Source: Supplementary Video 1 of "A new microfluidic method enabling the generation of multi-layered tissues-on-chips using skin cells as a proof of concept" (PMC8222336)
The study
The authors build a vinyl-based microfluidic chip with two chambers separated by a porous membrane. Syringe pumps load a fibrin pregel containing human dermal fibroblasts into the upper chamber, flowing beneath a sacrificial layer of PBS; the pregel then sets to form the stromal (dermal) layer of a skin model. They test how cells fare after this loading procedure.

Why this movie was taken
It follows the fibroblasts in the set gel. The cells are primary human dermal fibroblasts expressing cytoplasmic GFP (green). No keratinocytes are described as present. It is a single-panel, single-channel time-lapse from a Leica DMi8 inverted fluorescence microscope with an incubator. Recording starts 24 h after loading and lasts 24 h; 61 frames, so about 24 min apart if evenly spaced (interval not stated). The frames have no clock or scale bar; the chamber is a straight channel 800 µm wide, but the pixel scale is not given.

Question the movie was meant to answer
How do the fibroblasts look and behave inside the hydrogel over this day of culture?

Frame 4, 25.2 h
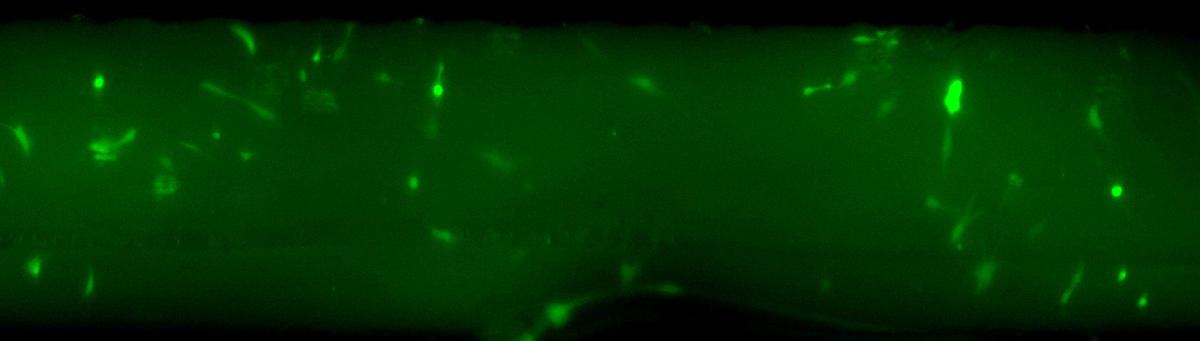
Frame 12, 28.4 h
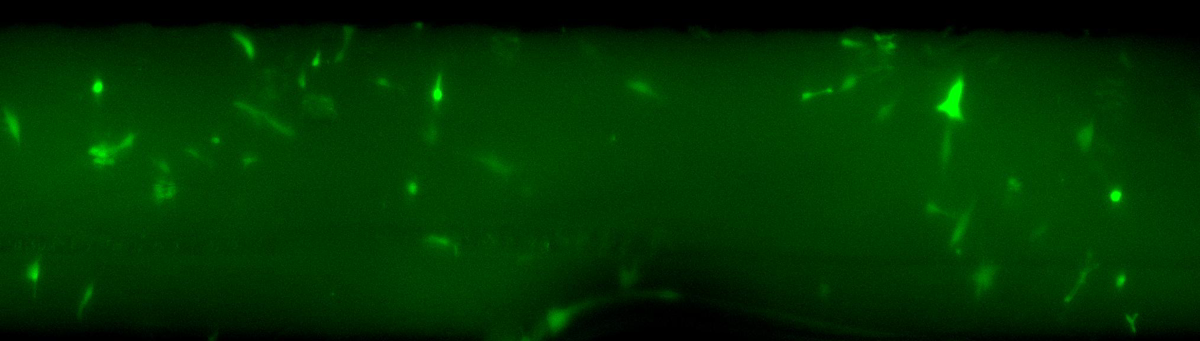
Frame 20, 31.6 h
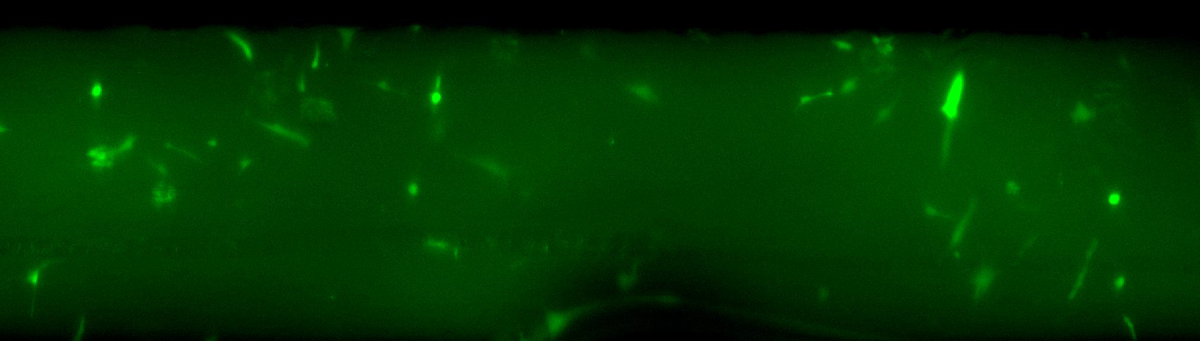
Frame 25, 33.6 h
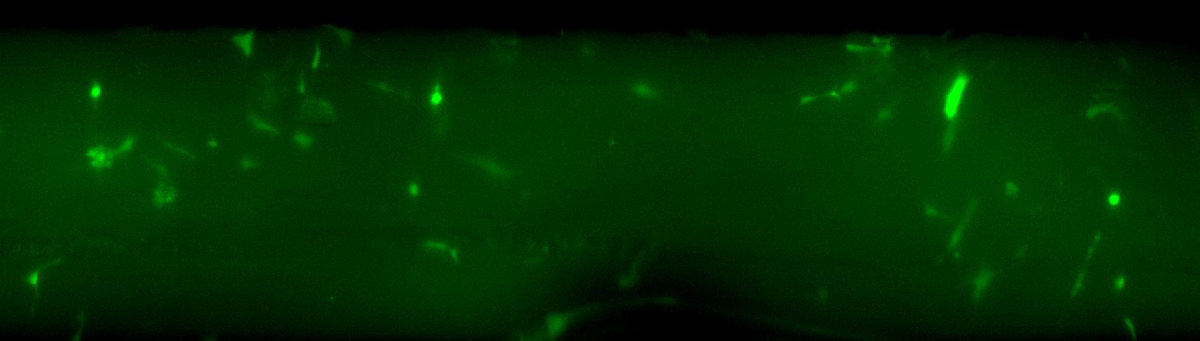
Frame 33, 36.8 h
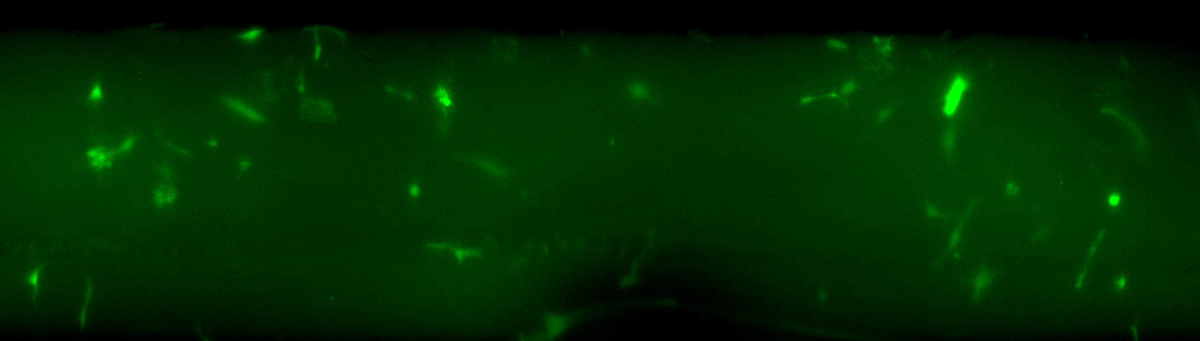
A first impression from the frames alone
One wall fibroblast shuttles to and from the same cluster about every 4.5 h for six visits. Seen: the cell joins the cluster near 25.2, 29.2, 33.6, 38.4, 43.2 and 47.6 h, giving intervals of 4.0-4.8 h, and leaves by roughly 55-60 µm (assumed scale) between visits. The spacing is strikingly regular for a fibroblast crawling in a gel, while the cluster stays put. Known: contact inhibition of locomotion can reverse a fibroblast, and cells on short one-dimensional lanes can turn periodically. Inference: the wall and cluster may form a short track with a repelling end, or the cell may have an internal polarity clock in which front and rear alternate. The far turning point has no visible neighbour, so contact alone cannot explain both turns.

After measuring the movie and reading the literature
A skin cell paces back and forth
In one movie, one human skin fibroblast in a gel chip paced along the same short stretch beside the wall for a day, coming up to the same stationary cluster six times about every 4.7 hours; what turns it round at either end was not tested.

What turns this cell round is not tested: the movie has one colour, no depth and no perturbation, and the only other movie shows no cells. What follows is one cell of thirteen tracked.

Near the upper wall a fibroblast spends the recorded day pacing over one short stretch. It comes up to a stationary cluster six times, the first visit already under way and the last cut off by the movie's end, and turns five times at the other side. The near turns fall within 2 px and the far turns within 5 px of each other. Both ends of the cell advance, and the far site is nearly empty when it is at the cluster, so the cell itself relocates. Drift and brightness do not follow it. The other twelve tracked cells turn at most four times against its nine, though three of those tracks contain jumps and one of them also goes to and fro over a longer path.

The cycle averages about 4.7 h at an assumed 24 min per frame. 'Strikingly regular' is too strong. Departures from the far end are even (CV 2.6%), but departures from the cluster range from 3.15 to 5.50 h (CV 22%), and one attempt aborts. A simulated cell with random pauses between two fixed ends looks this periodic in 10% of runs.

The simplest account is therefore confined pacing: thin front first, body after, fast mid-track and slow at both ends. Cancer cells on printed lanes behave this way. Their published line gives 4.7-5.0 h for the stretch swept here, but only about 4 h if Fig. 8C's scale bar is used instead of the nominal channel width. The agreement is loose. Against it, such cells are stationary on average in rectangles and do not pace on the shortest lanes.

At the cluster the dark gap partly closes in all five visits measured, which fits contact inhibition or obstruction but could be blur or overlap in depth. At the far end no neighbour or notch is resolved, so contact cannot account for that turn as far as the images show.

The paper says only that the cells are very motile; Figs 5, 8 and 9 and the supplement show no migration data. Pacing on lanes, and back-and-forth motion of fibroblasts in matrix, are known. What remains new is a single unpatterned instance with a cell cluster at one end. Imaging depth and fibres at the far turn, then removing the cluster, would decide whether the track sets the period.

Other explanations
1. Contact inhibition at the cluster with an unrelated turn at the far end (20%). For: in 5 of 5 near visits measured (visits 2-6) the dark gap closes to 0.32-0.51 of the dimmer peak, against 0.00-0.02 at all 5 far turns. Against: this may be blur or overlap at another depth, so touch is not shown; cluster position barely responds (sd 0.16 px, r -0.36; intensity r -0.31), which light from the cell could produce. Most neural crest pairs separate within 30 min; this cell lingers about 1-3 h near the cluster, depending on the cut-off.
2. Internal timer (8%). For: even far-end departures; near and far stays compensate (r -0.91 to -0.99). Against: four cycles, permutation p 0.04-0.125 depending on crossing level and drift reference; near-end departures CV 22%; a random-pause model is not excluded; end points stay fixed.
3. Attraction to the cluster (chemical or through the matrix) with return (6%). For: fastest mid-track runs are towards it (0.85 against 0.61 µm/min). Against: it does not explain the repeated departures.
4. Elastic tether too dim to see (5%). Against: both ends move, far footprint nearly empty.
5. Artefact or different cells (<1%): checks. The lower chamber is described as constantly perfused at 40 µL/h.

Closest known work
Nearest: PMC7153896 (opened in passages), Zhou 2020. Same: pole-to-pole pacing with stall and repolarisation, similar speed, period of hours. Different: MDA-MB-231 cells on 2D printed lanes with known repellent ends. What is left as new: one primary dermal fibroblast pacing without a made pattern, beside a wall in a fibrin chip, with a stationary cell cluster at one end.
PMC11062138 (passages): review; lane length and reversal time set quasi-periodic motion; deterministic or random origin is disputed.
PMC12392504 (passages): limit-cycle hopping on two-state patterns; stationary on average on rectangles, which counts against a simple track.
PMC9395190 (passages): fibroblasts in cell-derived matrix, some moving back and forth about a fixed position; cell fragments turn about every 36 min. Shorter time scale, no cluster.
PMC3773336, PMC5161303 (passages): contact inhibition on 1D lines, mainly single collisions.
PMC10014943 (passages): oscillatory Rac/Rho/paxillin model in CHO-K1.

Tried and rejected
Drift, background and duplicate-frame artefacts; a shared rhythm; GFP shuttling in a fixed cell; a wall notch or dim neighbour at the far turn (none resolved). Clock claim weakened: an earlier simulation gave P = 0.0014 for the far-departure CV, but its pause model was assumed and the evenest phase chosen; a second bounded-walker null gives 10% for spectral sharpness, and the opposite phase has CV 22%. Cell and cluster merged in segmentation at f50, replaced in checks. Automatic peak counts of 90-100 objects per frame include texture and several peaks per cell, so are not used as a cell count. A remembered lead on zyxin/p130Cas 3D oscillation found no relevant paper in the open library.

